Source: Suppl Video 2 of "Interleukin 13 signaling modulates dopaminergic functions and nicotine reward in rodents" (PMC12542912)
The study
The authors apply the cytokine IL-13 to dopamine neurons of the ventral tegmental area (VTA) in mouse brain slices, record their activity by calcium imaging and patch clamp, and test how IL-13 and nicotine interact, in slices and in behaviour.

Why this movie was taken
It belongs to the experiments combining IL-13 (10 ng/mL) and nicotine (10 µM). It shows an acute VTA slice from a DAT-Cre mouse, four weeks after injection of a Cre-dependent virus, so that the calcium indicator GCaMP6s (green, brighter when calcium rises) is expressed in dopamine neurons. Single panel. Printed labels name the phase, from "Baseline" to "Washout"; the order of the drugs in between is not certain from the text. The printed clock runs from 00:00 to 04:58, probably minutes:seconds. The frame interval is not stated. Scale bar 100 µm.

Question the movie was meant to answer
Does GCaMP6s fluorescence in VTA dopamine neurons change during the labelled drug phases and washout, and if so, in which cells and in which direction?

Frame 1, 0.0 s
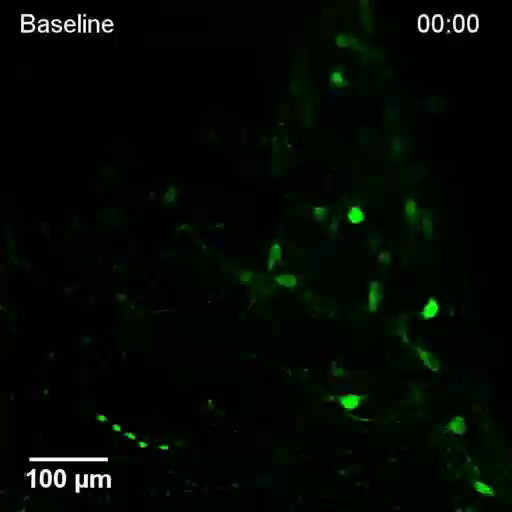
Dopamine neurons of the ventral tegmental area sit here in an acute slice, cut off from most long-range inputs but still with local GABA and glutamate synapses. In other slice work these cells fire as slow pacemakers at a few hertz, and each spike admits calcium through voltage-gated channels, so GCaMP6s, which decays over about a second, reports smoothed firing rather than single spikes. Nicotine normally depolarises them through α4β2- and α6-containing receptors, which then desensitise. IL-13 acts through IL-13Rα1, reported in dopamine neurons; the experiment asks whether the cytokine shifts their activity and how it combines with nicotine.

At baseline the neurons are already unequal. A few round or oval somata, roughly 15–20 µm across, glow intensely, while more are dim, including a spindle-shaped cell whose indicator extends into a dendrite and spares its centre, as expected when GCaMP is excluded from the nucleus. One bright neuron sends out a thin curved process. The brightest, evenly filled cells may hold high calcium, express more indicator, or be stressed by slicing; one frame cannot separate these. Away from the somata, a neurite forms a string of bright beads, either natural varicosities or swelling after injury. Changes within each cell will be the real readout.

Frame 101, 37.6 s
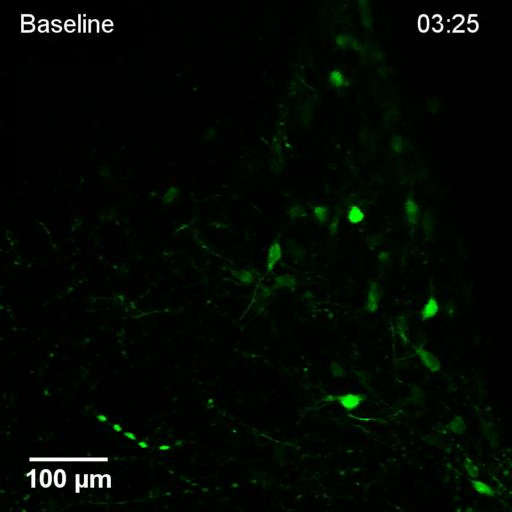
Still without drug, the dopamine neurons generate slow calcium transients of their own, and most cells keep their own timing. The spindle-shaped neuron oscillates with a period of about 45 s, and its dendrites rise and fall with its soma, so the whole somatodendritic tree takes part. The round neuron near the tissue edge (called lateral here, because no orientation is printed) produces a cluster of transients in the first minute and further ones near 01:39 and 02:33, each falling by half in about 20 s. The small soma above the bright ventral neuron gives one transient peaking near 00:33, and the oval neuron beside the spindle-shaped cell gives one near 00:45. These decays are far slower than GCaMP6s itself, so they probably report bursts of firing or slow calcium clearance.

Independence is not complete. A dim soma overlying the elongated neuron, about 200 µm from the round lateral cell, rises with most of its transients, which suggests shared input or coupling; spike coupling occurs in a minority of VTA pairs in other slice work (PMC6603227).

The brightest round soma and the beaded neurite hardly vary; the former is partly saturated, so both are poor reporters. Any drug response must exceed this spontaneous activity.

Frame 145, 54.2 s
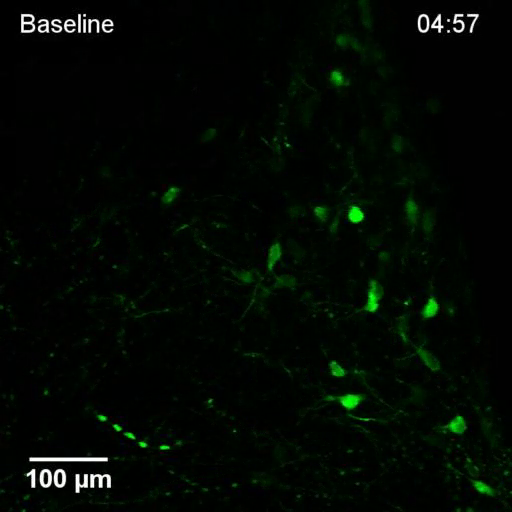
The dopamine neurons keep producing spontaneous calcium events without drug, on different timescales. The elongated neuron medial to the bright lateral cell climbs from about 03:42, in two steps, and stays high for the remaining minute, while a process at its base becomes visible by 04:11. This suggests a sustained rise in firing or calcium entry that reaches its dendrite.

Other cells are briefer. The round ventrolateral neuron gives a transient near 03:55, decays, and fires again from about 04:53. The small soma above the bright ventral neuron, silent since its flare near 00:33, rises again by 04:53, so it is intermittently active rather than dying. The spindle-shaped neuron continues its slow oscillation, with a trough near 04:15 and another peak near 04:34.

The dim soma overlying the elongated neuron again rises with the round neuron, and two medial somata also brighten as the last transients start. Near-coincident rises in separated cells point to some shared drive, or coupling, on top of each cell's own rhythm. The population as a whole neither climbs nor falls much, so single flares in the drug phases will be weak evidence, and a shift shared by many cells will be stronger.

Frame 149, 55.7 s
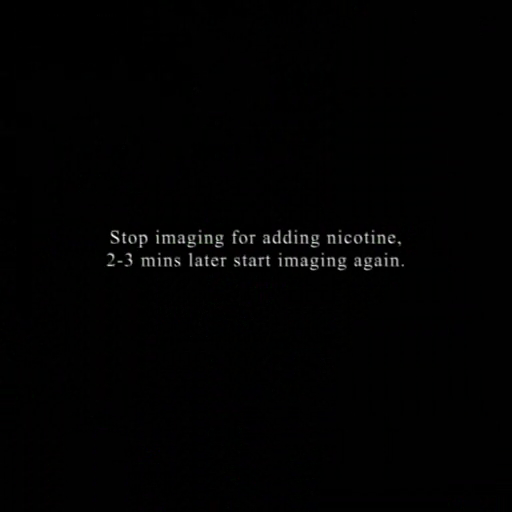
Nicotine is added to the dopamine neurons' bath during a recording gap, and it probably reaches them there. Imaging stops at the end of baseline and, according to the card, resumes 2–3 minutes after nicotine is added, so no calcium change is visible here. Nicotine is the first drug named after baseline, which begins to settle the order.

The gap probably hides the most dynamic part of the response. In other work, nicotine activates and then desensitises its receptors within seconds to minutes (PMC3744411), depolarising dopamine neurons through α4β2- and α6-containing receptors. Local GABA neurons also carry α4β2 receptors, so they can be excited and then lose cholinergic drive. Presynaptic α7 and β2-containing receptors raise glutamate and GABA release onto VTA neurons (PMC6893235); at 10 µM, a high concentration, these are probably engaged and desensitised too.

The resumed frames will therefore show a mixture of remaining direct drive, desensitisation and altered synaptic input. A cell that looks unchanged may still have responded, and focus could have shifted during the pause.

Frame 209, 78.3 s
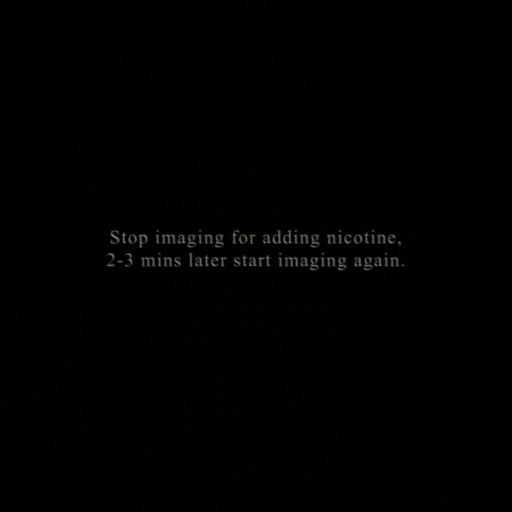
The dopamine neurons stay out of view, because the nicotine-addition card is still up and only dims by the end, so nothing about their calcium can be read here. The missing fluorescence is not silencing. The time the card spends on screen does not measure exposure either, since only its text gives the delay of 2–3 minutes.

The card says when nicotine is added, not when it arrives. Bath exchange and diffusion into the slice probably take tens of seconds or more, so cells at different depths could be at different stages of activation and desensitisation when imaging resumes. The card does not mention IL-13, so whether the cytokine is added later or is already present remains open. A nicotine effect would be most convincing as a sustained shift across several cells that varied at baseline.

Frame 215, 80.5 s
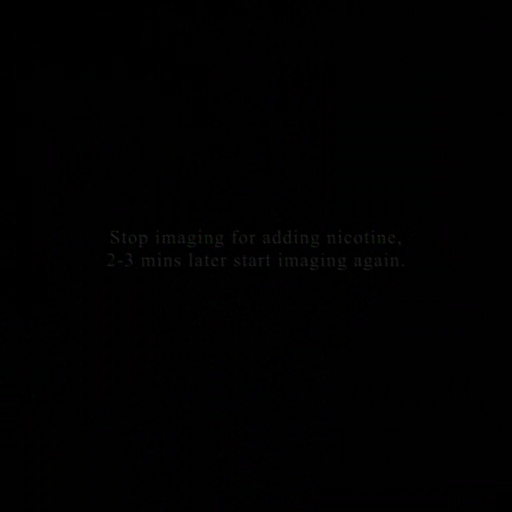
The dopamine neurons are still unobserved: the nicotine card has faded almost to black, no soma or process is visible beneath it even when the frame is brightened, and so this interval says nothing about their calcium.

When imaging resumes, the first frames will show the neurons already minutes into nicotine, so they can reveal a state but not how the cells entered it. A soma that is brighter than at baseline could be held up by receptors that have not desensitised or by stronger glutamate input. A dimmer one could reflect inhibition from local GABA neurons, or depolarisation strong enough to inactivate sodium channels and stop spiking, although that block can also leave calcium high. The cells that were active at baseline, such as the round lateral neuron with its repeated transients and the oscillating spindle-shaped neuron, will be more informative than the constantly intense somata, which probably have little room to brighten.

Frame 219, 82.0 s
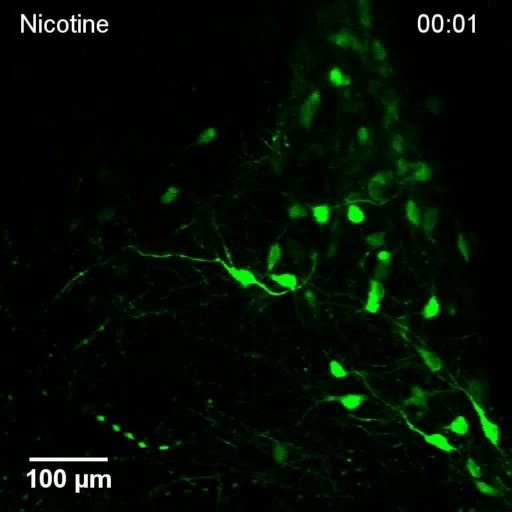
Many dopamine neurons come back into view brighter under nicotine than at the end of baseline, the largest shift so far. Of 26 somata followed, 23 have gained signal, with a median near threefold, and none has clearly lost it. The round ventrolateral neuron, the oval central neuron, the small soma above the bright ventral neuron and the more medial of the two round somata are now intense. A multipolar neuron beside the oval cell and two ventrolateral neurons, barely visible before, now shine along their dendrites.

This fits depolarisation through nicotinic receptors with calcium entry in soma and dendrite. In vivo, nicotine excites many VTA dopamine neurons and inhibits a more medial subset (PMC4313096), and here too some cells stay dim. The beaded neurite is no brighter, so stronger illumination or display scaling does not explain the gain. A change of focal depth contributes, because a curved process and several blurred somata near the round pair newly appear, and the rise itself went unrecorded.

The clock has restarted at 00:01, counting time within this recording and not since nicotine was added. The label names nicotine alone, making it likely that IL-13 comes later.

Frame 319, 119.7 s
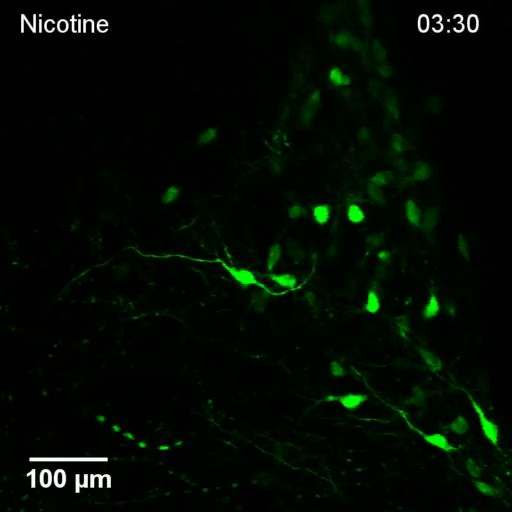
The dopamine neurons lose much of the calcium signal they showed at the start of the nicotine recording, while spontaneous transients re-emerge. The round ventrolateral neuron is the first to drop: nearly saturated until about 00:30, it falls by half by about 01:30, then produces brief transients every 15–30 s. The small soma above the bright ventral neuron holds until about 01:30 and is down to under half by 03:00. The oval neuron stays saturated until about 01:40 and then shows repeated transients. The neuron overlying the elongated cell also fades early.

This staggered return from a high plateau to transients is what receptor desensitisation, cell by cell, would produce; local GABA inhibition could add to it. Fading this large was absent at baseline, when the same imaging cost the field little signal, so simple bleaching is unlikely to explain all of it. Slow focus drift does contribute, because the curved process near the two round bright somata disappears while ventral neurites become clearer. The most intense cells, including the multipolar neuron, barely change, consistent with saturation, so they do not show that they escaped desensitisation.

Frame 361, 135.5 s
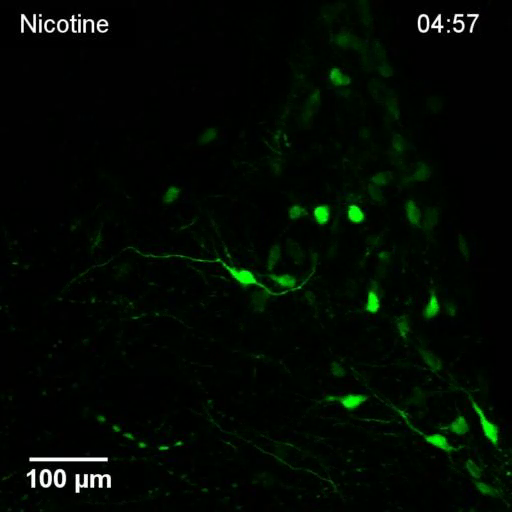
Minutes into nicotine, the dopamine neurons keep losing the raised calcium signal, and by the end the number of clearly bright somata is back near its baseline level. The small soma above the bright ventral neuron falls by half, mostly between 04:00 and 04:30, and the spindle-shaped neuron beside the multipolar cell dims after about 04:15. The round ventrolateral neuron keeps producing transients: it reaches a trough near 04:12 and is brought up again by further events from about 04:20. The cell was therefore not lost or silenced, and spontaneous bursting returns as the high plateau subsides. The oval neuron likewise shows repeated transients on a falling level.

A dim neuron beside one of the two round bright somata brightens modestly, so cells still move in opposite directions. The multipolar neuron and the two round somata remain intense. A transient, population-wide nicotine response that fades over minutes is the simplest reading, with desensitisation a likely cause. Long ventral neurites become clearer while a dendrite of a bright ventrolateral neuron thins out, so slow focus drift accounts for part of the loss.

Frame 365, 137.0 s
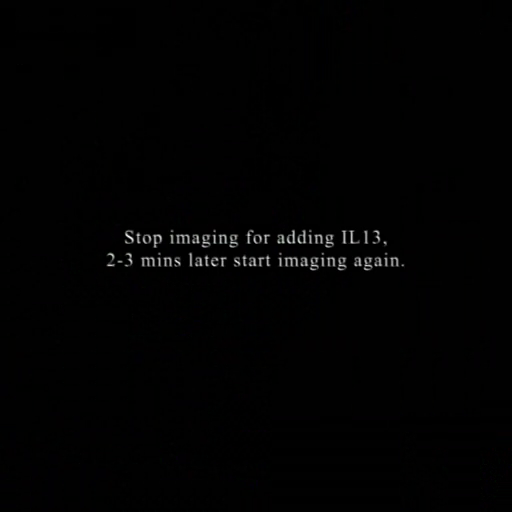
The dopamine neurons pass out of view while IL-13 is added, so their calcium cannot be followed here. The card settles the order: nicotine first, then the cytokine, with imaging to resume 2–3 minutes later. It does not say whether nicotine stays in the bath.

IL-13 has no channel of its own to open. In other cells it pairs IL-13Rα1 with IL-4Rα and activates JAK kinases and STAT6. STAT6-driven transcription usually needs tens of minutes or longer, so a change within a few minutes would more likely come from kinase signalling onto ion channels or synapses, or indirectly through neighbouring glia.

The reference state is now the end of the nicotine recording, when most neurons had lost much of their raised signal and many were still falling. Because there is no parallel nicotine-only recording in this movie, continued desensitisation, bleaching or refocusing could mimic an IL-13 effect.

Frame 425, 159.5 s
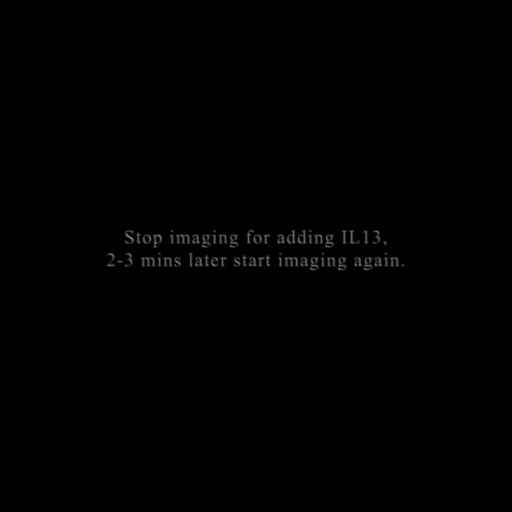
The dopamine neurons remain unobserved: the IL-13 card is still up and only starts to dim, so this interval shows nothing about their calcium or about when the cytokine takes effect.

IL-13 probably reaches the cells more slowly than nicotine did. It is a protein of about 12–13 kDa, whereas nicotine is a small molecule that crosses membranes readily, so the cytokine must work its way through the extracellular space of the slice. At 10 ng/mL it is just under 1 nM, a concentration that in other cells engages the IL-13Rα1/IL-4Rα complex, but superficial neurons could be exposed before deeper ones.

When imaging resumes after the stated 2–3 minutes, early signalling may therefore still be developing. A cytokine effect would be more convincing as a progressive shift shared by several previously wandering cells than as an immediate difference across the gap.

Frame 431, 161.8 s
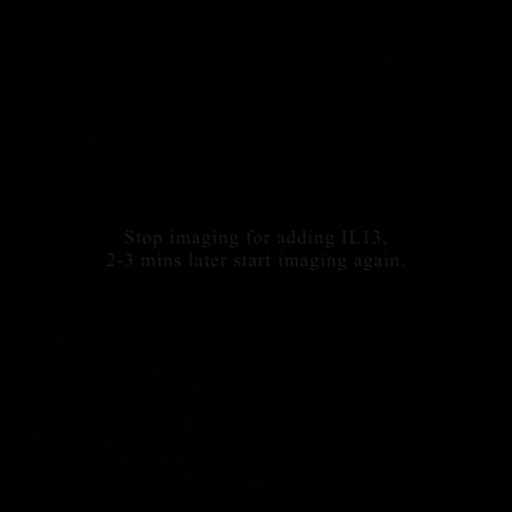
The dopamine neurons are still unobserved: the IL-13 card has faded almost to nothing, and no soma or process shows beneath it even when the frame is brightened, so this interval carries no information about their calcium.

When they return, the direction of any change will be open to more than one reading. If IL-13 signalling raises excitability, for instance through kinase action on pacemaker or potassium channels, the spindle-shaped neuron and the small soma above the bright ventral neuron, both dim at the end of nicotine, have room to brighten. If it reduces firing or calcium entry, the round ventrolateral neuron should lose the transients it was still producing late in nicotine. Either result in a single cell would match the spontaneous switching already seen, and a further fall would also continue the decline under way in nicotine, so agreement among several cells matters more.

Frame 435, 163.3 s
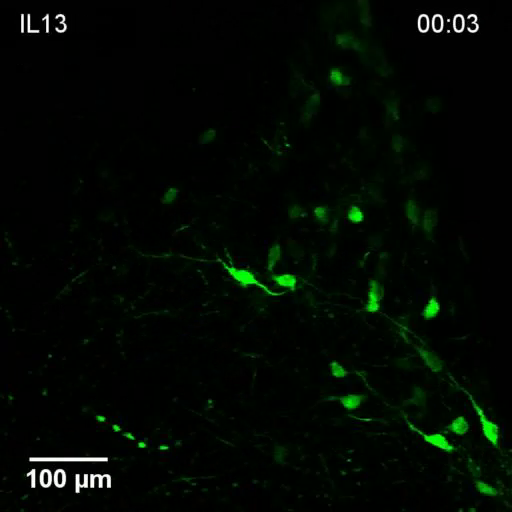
Minutes after IL-13 was added, the dopamine neurons have shifted in both directions, so the cytokine has neither silenced them all nor driven them to a common high level. Of 26 somata followed, nine are brighter than at the end of nicotine and eight dimmer. The small soma above the bright ventral neuron, the oval neuron and the spindle-shaped ventrolateral cell have gained signal, and the round ventrolateral neuron starts bright. The more medial of the two round somata has dropped to about a third, near its baseline level, and the ventral bright neuron and blurred somata near the tissue edge are dimmer too. The multipolar neuron and its two bright ventrolateral counterparts stay intense.

The losses could reflect IL-13 signalling or a continuing fall from the nicotine response, and the gains spontaneous transients or rest from illumination. Refocusing in the pause is also likely, because the fallers include several cells that only became prominent after the first pause.

The label names only IL-13, which does not prove nicotine was removed. Early JAK signalling could still be building, so the coming minutes matter more than this starting state.

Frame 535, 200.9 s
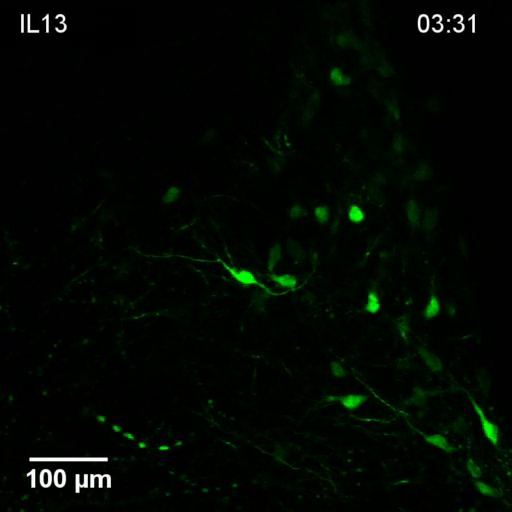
The dopamine neurons keep generating calcium transients in the first minutes of IL-13, and then many lose signal. The round ventrolateral neuron gives events near 00:30 and 00:50, then fades to almost nothing by about 03:00. The neuron overlying the elongated cell rises with those two events, so this distant pair is active together again. The spindle-shaped ventrolateral neuron brightens to a peak near 00:45 before falling steadily, and the small soma above the bright ventral neuron halves between about 01:35 and 02:20 under continuing small transients. The oval neuron at the end of the long oblique dendrite starts to fade by about 01:30 and drops sharply around 03:25. The process-bearing cell and the oval neuron beside the multipolar cell dim later.

This is the direction predicted if IL-13 lowers firing or calcium entry, perhaps through kinase signalling onto channels or synapses. Yet the elongated neuron continues slow oscillations and is higher near 03:00 than at the start, so suppression is not uniform. The round neuron also fell early in nicotine, and long ventral neurites emerge as other dendrites disappear, so focus drift probably contributes. Suppression by IL-13 is possible, not established.

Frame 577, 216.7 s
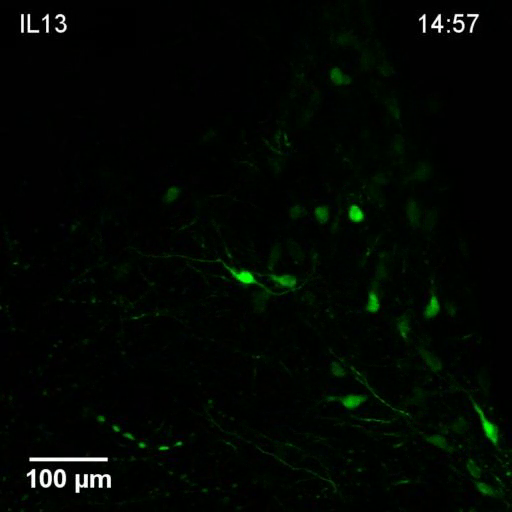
Several dopamine neurons keep losing signal in IL-13, gradually and without a clear sustained rise in any soma. The ventrolateral oval neuron at the end of the long oblique dendrite, already reduced by half, continues down until its soma is dim, and the small soma above the ventral bright neuron and the spindle-shaped cell beside the multipolar neuron also weaken. The elongated neuron now drops too. The oval cell beside the multipolar neuron falls to a third of its early level but still produces transients, as does the round ventrolateral neuron once, near 04:20, so these cells remain excitable. This fits slow, incomplete suppression of firing or calcium entry by IL-13 signalling.

Yet as the ventrolateral soma and its nearest dendrite fade, the more distant dendrite in line with it stays clear, and other ventral neurites sharpen. Slow focus drift therefore probably explains part of the loss, and bleaching may add to it.

The clock runs normally to 04:54 and then reads 14:57 in the next printed time, with the field unchanged, so this is a misprint of 04:57 and not ten more minutes of cytokine.

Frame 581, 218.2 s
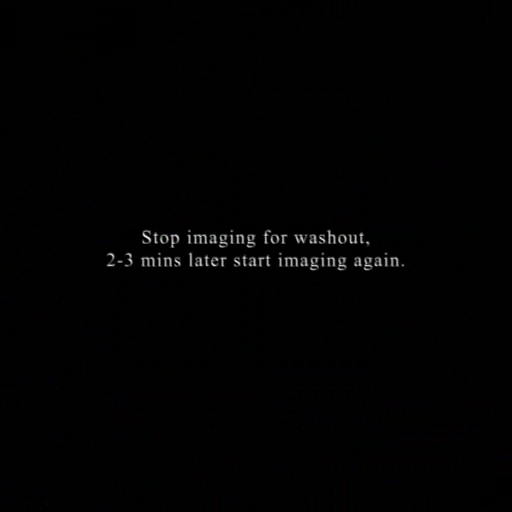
The dopamine neurons go out of view as drug washout begins, so their calcium cannot be followed. The card says imaging resumes 2–3 minutes later, completing the order: baseline, nicotine, IL-13, washout. It does not say which drugs were still in the bath.

Removing drug from the bath need not reverse its action quickly. In other cells IL-13 leaves the IL-13Rα1/IL-4Rα complex slowly, and bound receptors can be internalised and keep signalling, so suppression could outlast the cytokine. If nicotine was still present, its receptors would also need minutes to recover from desensitisation as it clears.

The informative cells are those that dimmed in IL-13: the round and oval ventrolateral neurons and the small soma above the ventral bright neuron. Their gradual, shared recovery during washout would support reversible suppression, whereas an immediate jump could be refocusing. Persistent dimness would fit lasting signalling, bleaching or rundown equally well.

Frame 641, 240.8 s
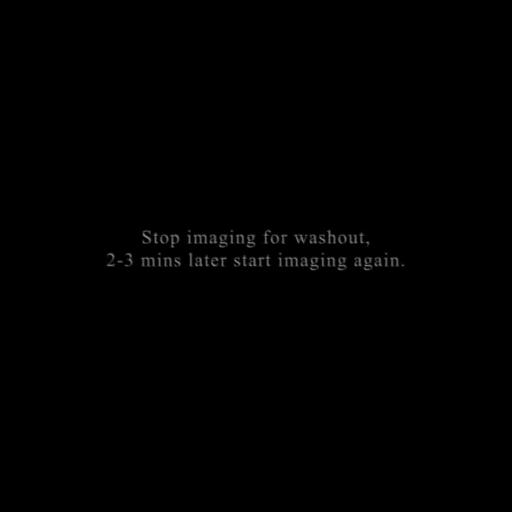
The dopamine neurons remain unobserved: the washout card is still up and only dims by the end, so this interval shows neither recovery nor continued loss of calcium.

Clearing the bath is only the first step in reversing either drug. Nicotine is a membrane-permeant weak base that in other cells collects in acidic compartments, so some could leak back out of the tissue at levels that keep high-affinity α4β2 receptors desensitised. IL-13 must diffuse out through the extracellular space. Even then, kinase effects on channels would end only as phosphatases and feedback inhibitors such as SOCS proteins act, while any STAT6-driven transcription would last longer.

Two or three minutes of washing is therefore probably too short for full reversal. Incomplete recovery when imaging resumes would not rule out a drug effect, and brightening limited to one or two cells would be no more than the baseline wandering.

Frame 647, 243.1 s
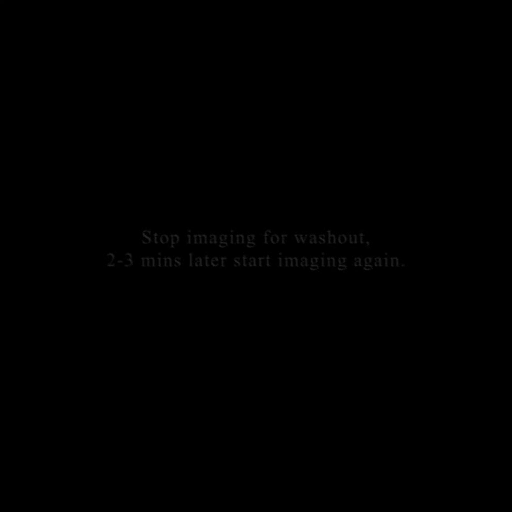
The dopamine neurons are still unobserved: the washout card has faded further, and no soma or process appears beneath it even when the frame is brightened, so nothing can be said about recovery or continued calcium loss.

One pattern from the earlier phases matters for what follows. In both nicotine and IL-13, several cells lost signal during the recording, and the small soma above the ventral bright neuron looked well filled again after the intervening pause. Besides refocusing, a rest from excitation light could contribute, because indicators can partly recover from reversible bleaching in the dark, and strong illumination can itself alter firing in other slice work. A brighter population at the first washout frame could therefore reflect the pause rather than drug removal. If the same neurons then fade again without added drug, the case for IL-13 suppression weakens; if they hold their signal, it strengthens somewhat.

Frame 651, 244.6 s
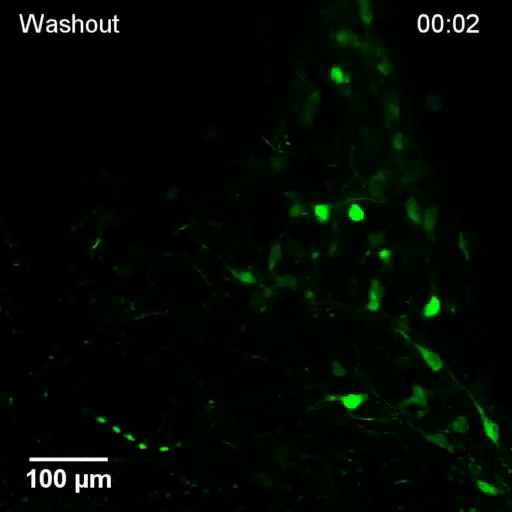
Many dopamine neurons are brighter minutes into washout than at the end of IL-13: 16 of 26 somata followed have gained signal and only four have clearly lost it. The more medial of the two round somata, the bright lateral cell, the ventral bright neuron, the spindle-shaped ventrolateral neuron and the small soma just ventral to the round pair rise roughly two- to several-fold. The round ventrolateral neuron, almost lost during IL-13, is visible again with a darker centre, so its soma survived. This is the pattern expected if IL-13 had held calcium down and is being removed.

The multipolar neuron goes the other way, falling to about half and losing its long bright dendrite, and the oval cell at the end of the oblique dendrite stays dim. If nicotine had remained in the bath, its removal could lower such cells while others are released from IL-13.

Refocusing is a strong alternative: the thin curved process near the round somata and blurred cells near the edge, seen at the start of nicotine, are back. Recovery from reversible bleaching is also possible. Because the rise happened in the pause, it does not by itself show drug reversal.

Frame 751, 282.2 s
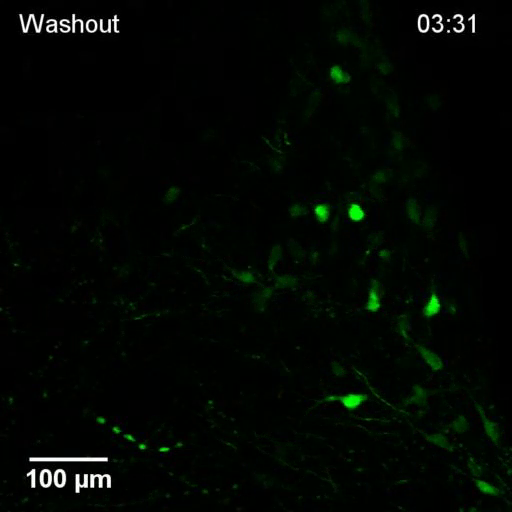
Many dopamine neurons lose calcium signal again during washout, although no drug is being added, which weakens the case that IL-13 alone caused the earlier fading. The first one to two minutes are fairly steady: the brightest somata hold, and the round ventrolateral neuron and the small soma above the ventral bright neuron produce repeated transients, every 25–50 s in the round cell, so spontaneous activity persists. Then the losses begin, staggered. The small soma just ventral to the two round bright somata declines mainly from about 01:30, the process-bearing cell starts near 01:45 and is halved by 02:30, the multipolar neuron falls after about 02:00, and the spindle-shaped ventrolateral neuron follows after 03:00. The round neuron's transients end just after 03:00, so its return was not a continuing recovery.

A late fall in so many cells suggests bleaching, rundown or focus drift, though lingering IL-13 signalling could contribute. Drift is clearly involved, because a long ventral dendrite sharpens by 01:13 and stays clear while the curved process near the round somata disappears. Bleaching alone would not produce that.

